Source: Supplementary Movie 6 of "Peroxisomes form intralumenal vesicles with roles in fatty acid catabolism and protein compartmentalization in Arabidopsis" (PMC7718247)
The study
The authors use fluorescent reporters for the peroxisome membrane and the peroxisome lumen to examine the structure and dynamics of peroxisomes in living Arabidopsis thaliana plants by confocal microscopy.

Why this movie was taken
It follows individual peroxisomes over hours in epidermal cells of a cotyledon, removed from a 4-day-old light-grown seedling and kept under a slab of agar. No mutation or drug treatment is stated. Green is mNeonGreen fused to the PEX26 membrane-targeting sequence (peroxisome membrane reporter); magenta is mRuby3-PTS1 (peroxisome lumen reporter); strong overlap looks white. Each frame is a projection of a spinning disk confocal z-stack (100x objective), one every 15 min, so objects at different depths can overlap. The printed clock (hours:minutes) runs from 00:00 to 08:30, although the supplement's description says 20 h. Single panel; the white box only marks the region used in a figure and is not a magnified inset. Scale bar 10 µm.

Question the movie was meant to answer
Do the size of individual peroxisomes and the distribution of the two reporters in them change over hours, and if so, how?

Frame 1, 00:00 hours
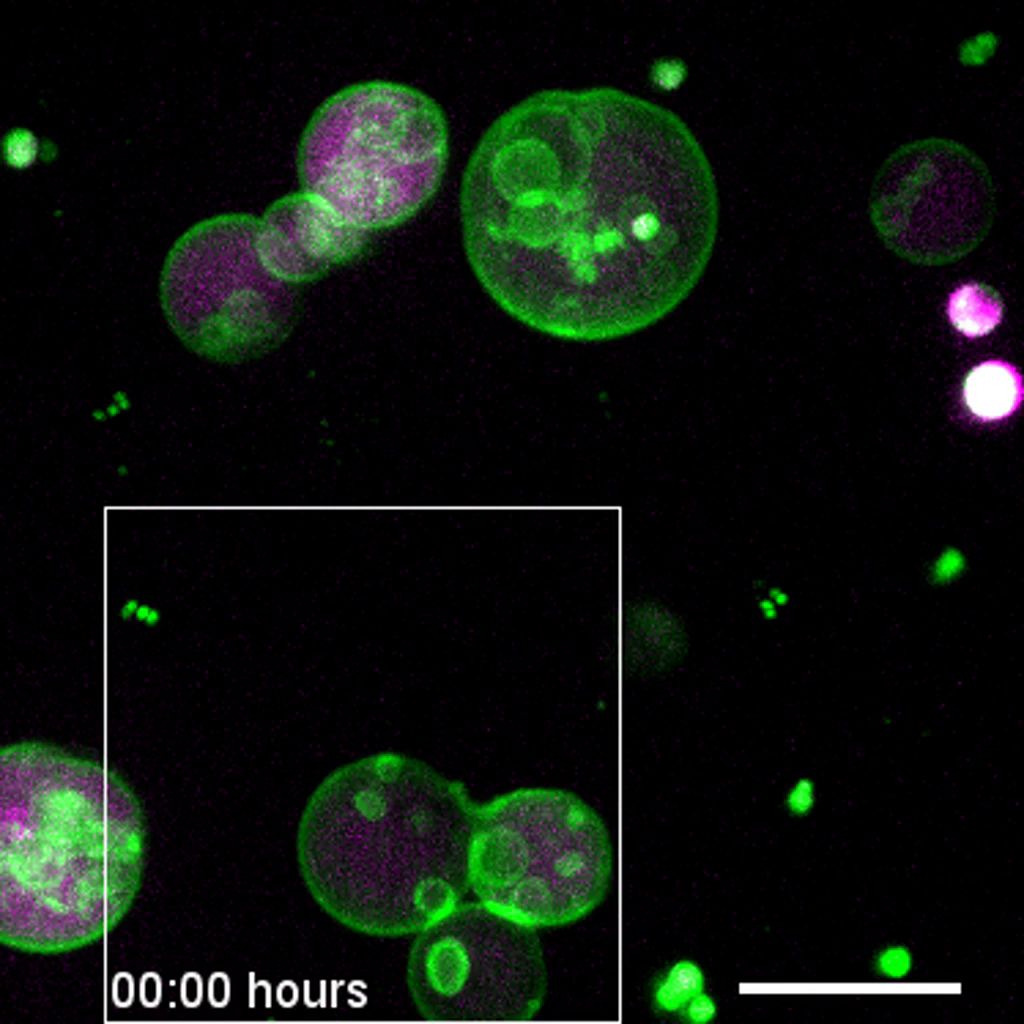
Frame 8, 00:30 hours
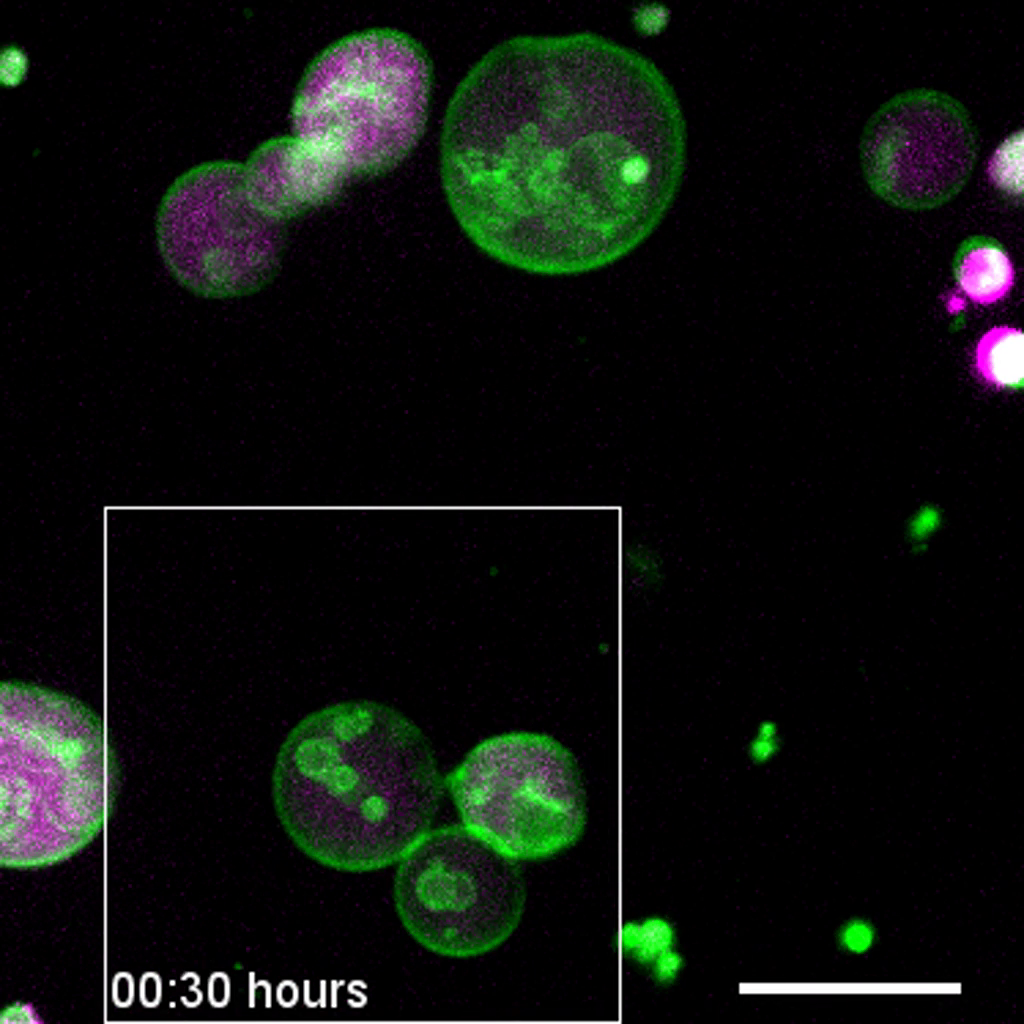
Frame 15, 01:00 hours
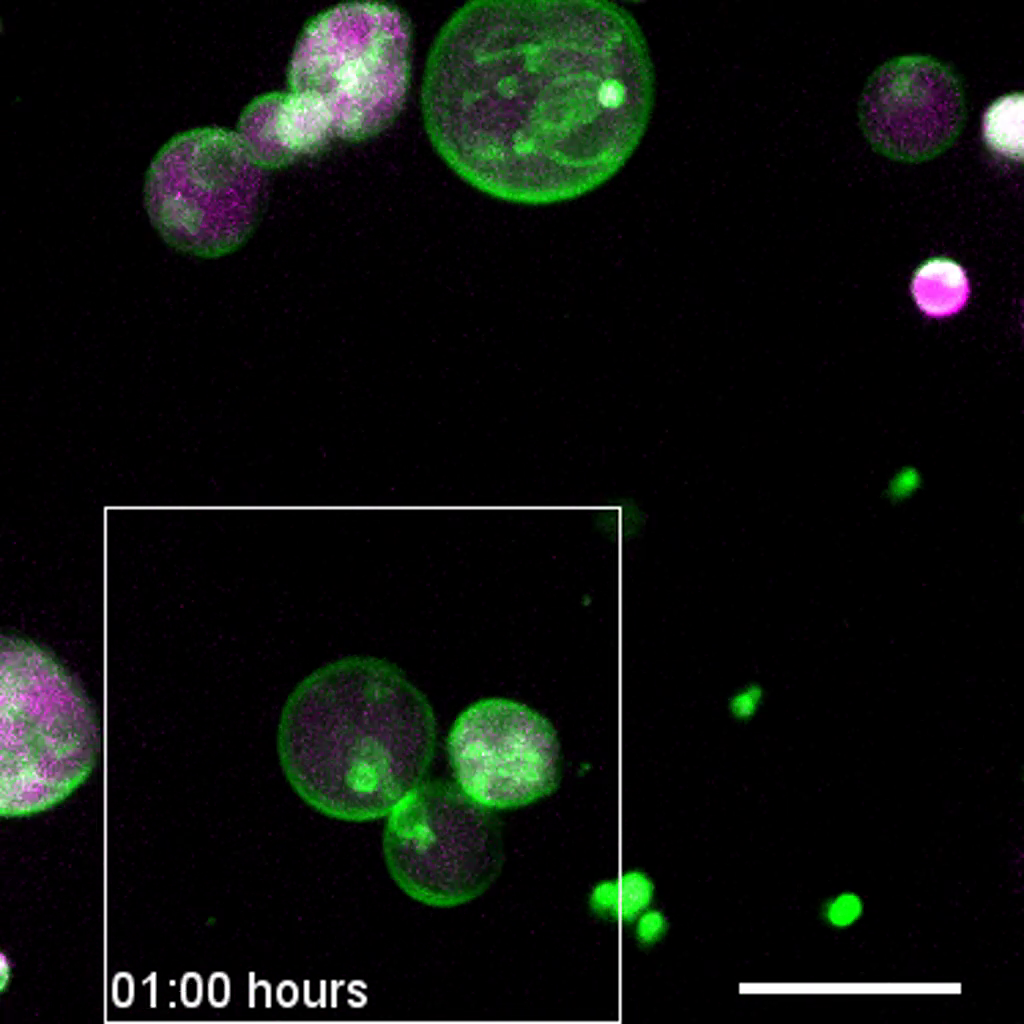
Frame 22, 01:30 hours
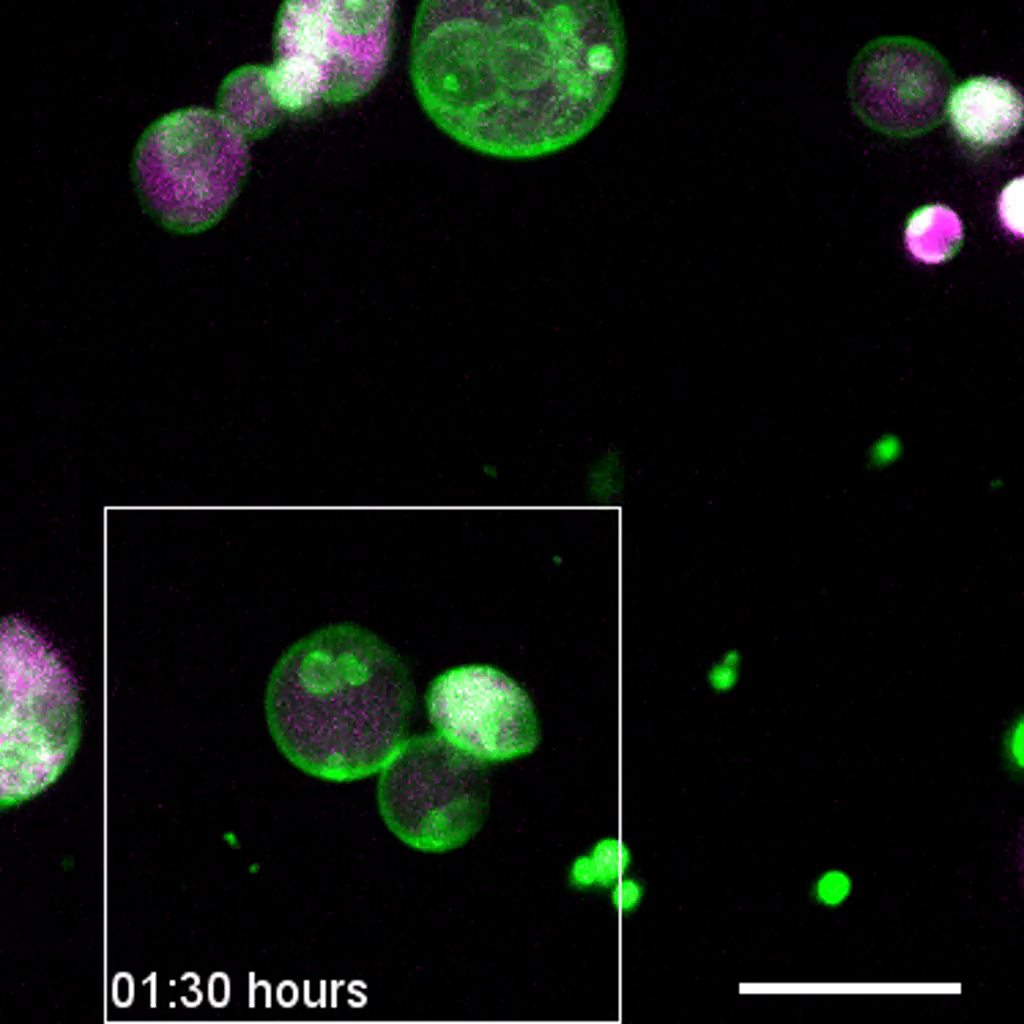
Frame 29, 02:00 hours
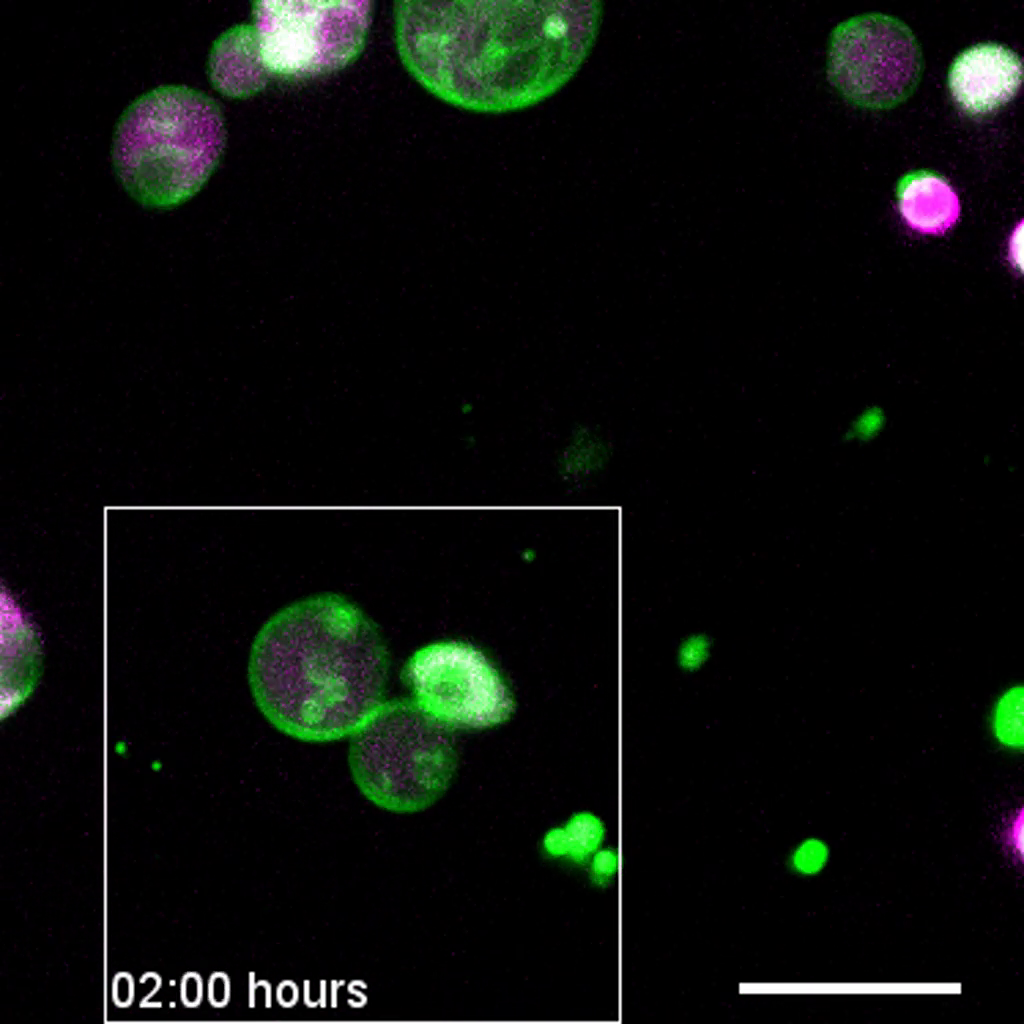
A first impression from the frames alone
Peroxisomes contain mobile, membrane-bounded compartments, some of which exclude the lumenal protein. Frames: PEX26-targeted membrane reporter marks separate rings inside the outer rim. They change number and place every 15 min (chain of four at 00:30, one cluster at 01:00, three rings at 01:15, about six at 01:45) but never leave the outline. Some rounded regions (oval chain member 01:45-02:45, lower trio member 02:45) hold little PTS1 reporter. Established: peroxisomes are usually drawn as a single membrane around one lumen, and folded PTS1 proteins enter that lumen. Inference: vesicles probably pinch inward from the outer membrane and enclose cytosol, which would divide the lumen and give extra membrane for β-oxidation or a route to remove membrane proteins. Projection means some rings could lie above or below.

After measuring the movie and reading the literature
Membrane vesicles inside plant peroxisomes, already reported
Large seedling peroxisomes hold membrane-bounded bubbles that change place, some with little of the usual interior protein, and this is the main result the source paper already reports.

Plant peroxisomes are usually drawn as one membrane around one lumen. In this movie 5 of 5 named peroxisomes contain more: rings, blobs or sheets of membrane reporter lie within the outer rim and are in different places at each 15-min time point. Only 35 real time points exist among 124 frames, so vesicles cannot be followed and 'never leave' is not testable. Budding, vesicle contents and this movie's own optical sections could not be examined either.

The claim that some compartments exclude the lumenal protein holds in 2 of the 4 bodies measured. In the right trio member, dark regions have 0.27-0.54 of the PTS1 signal at matched positions at four time points, although one further ring there gives 0.98 and the individual z values are modest (-1.3 to -2.6); a hole persists from 02:00. The lower-left chain member falls to 0.19, 0.37 and 0.31 of its median at 01:45, 02:00 and 02:45. Against the reader, the lower trio member at 02:45 shows no loss (1.10), and 0 of 9 small rings in the left member do (0.86-1.47). Projection dilutes small holes, so that null does not show PTS1 inside them.

Overlap in projection is the obvious rival. Single sections in Movies 1, 2 and 10 show rings inside closed outlines, and Movie 5 shows lumenal holes without any membrane reporter. In Movie 10 one small vesicle ends in depth before its host; two other positions tried were uninformative. Movie 7 repeats the rearrangement. Internal membranes are therefore secure; that each is detached from the outer membrane is not, and the largest body contains sheets or tubules.

How they form is untested here. The paper infers outer-membrane origin from shrinkage and from dominant-negative ESCRT proteins, and the authors concede in review that ESCRT's role may be indirect and that vesicle number could not be reliably quantified. Cytosolic content cannot be general, since some vesicles contain PTS1 or other peroxisomal proteins.

None of this is new. Intralumenal vesicles are the paper's title finding; Fig. 2a prints this very trio; Fig. 6a marks vesicles with and without PTS1; the ESCRT and beta-oxidation tests the reader proposed are in the paper. A 2025 review cites it as known. The finding is real but already reported, and scores low.

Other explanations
1. Separate organelles overlapping in projection: about 3%. For: Movie 6 is a projection, and 0 of 9 small rings in the left body reduce PTS1. Against: single sections and PTS1 holes, since an object above or below would not remove lumen signal.
2. Outer-membrane pockets or tubules still connected: about 15% for some structures, especially the sheets or tubules in the largest body. Against: rings in mid-lumen that change place; the paper calls wild-type vesicles free-floating. Continuity is not testable here.
3. Reporter-induced membrane: under 5%. Against: holes without a membrane reporter, two reporters.
4. Endosomes or autophagosomes: under 2%; the paper's FM4-64 and atg7-4 tests. I did not open those movies.
5. Lipid droplets or protein crystals: under 3% for ringed objects; the paper reports no lipid stain in vesicles; crystals have no membrane rim (established knowledge).
6. Saturation or display scaling making holes: under 2%; the holes are low in the red channel itself beside bright neighbours.

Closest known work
PMC7718247 (opened): the source paper; same cells, same trio, same conclusion including PTS1-poor vesicles, ESCRT and beta-oxidation. Nothing observed here is left as new. Only untested ideas remain: cytosol as content and removal of membrane proteins. It cites older electron micrographs of invaginations and vesicles in seedling peroxisomes (not opened). PMC12051064 (opened at passages on peroxisomes): 2025 review listing ESCRT-mediated vesicle formation in plant peroxisomes, citing the source paper. Searches in checks gave no other direct match.

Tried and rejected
Automatic segmentation: watershed merged touching bodies and counted label text; only the left body's rough counts are kept. Its ring/rest red ratios (0.52 to above 4) were discarded and replaced by hand-placed discs with controls in the same body. Discarded discs: left ring2 at frame 1 (2.24, against exclusion, at the contact between bodies) and a second right-body position at frame 25 (0.19, for exclusion, near the edge). Four discs had too few controls: left ring b and the lower ring at frame 8, and the right hole at frames 29 and 35. In Movie 10, two of three depth positions were uninformative.

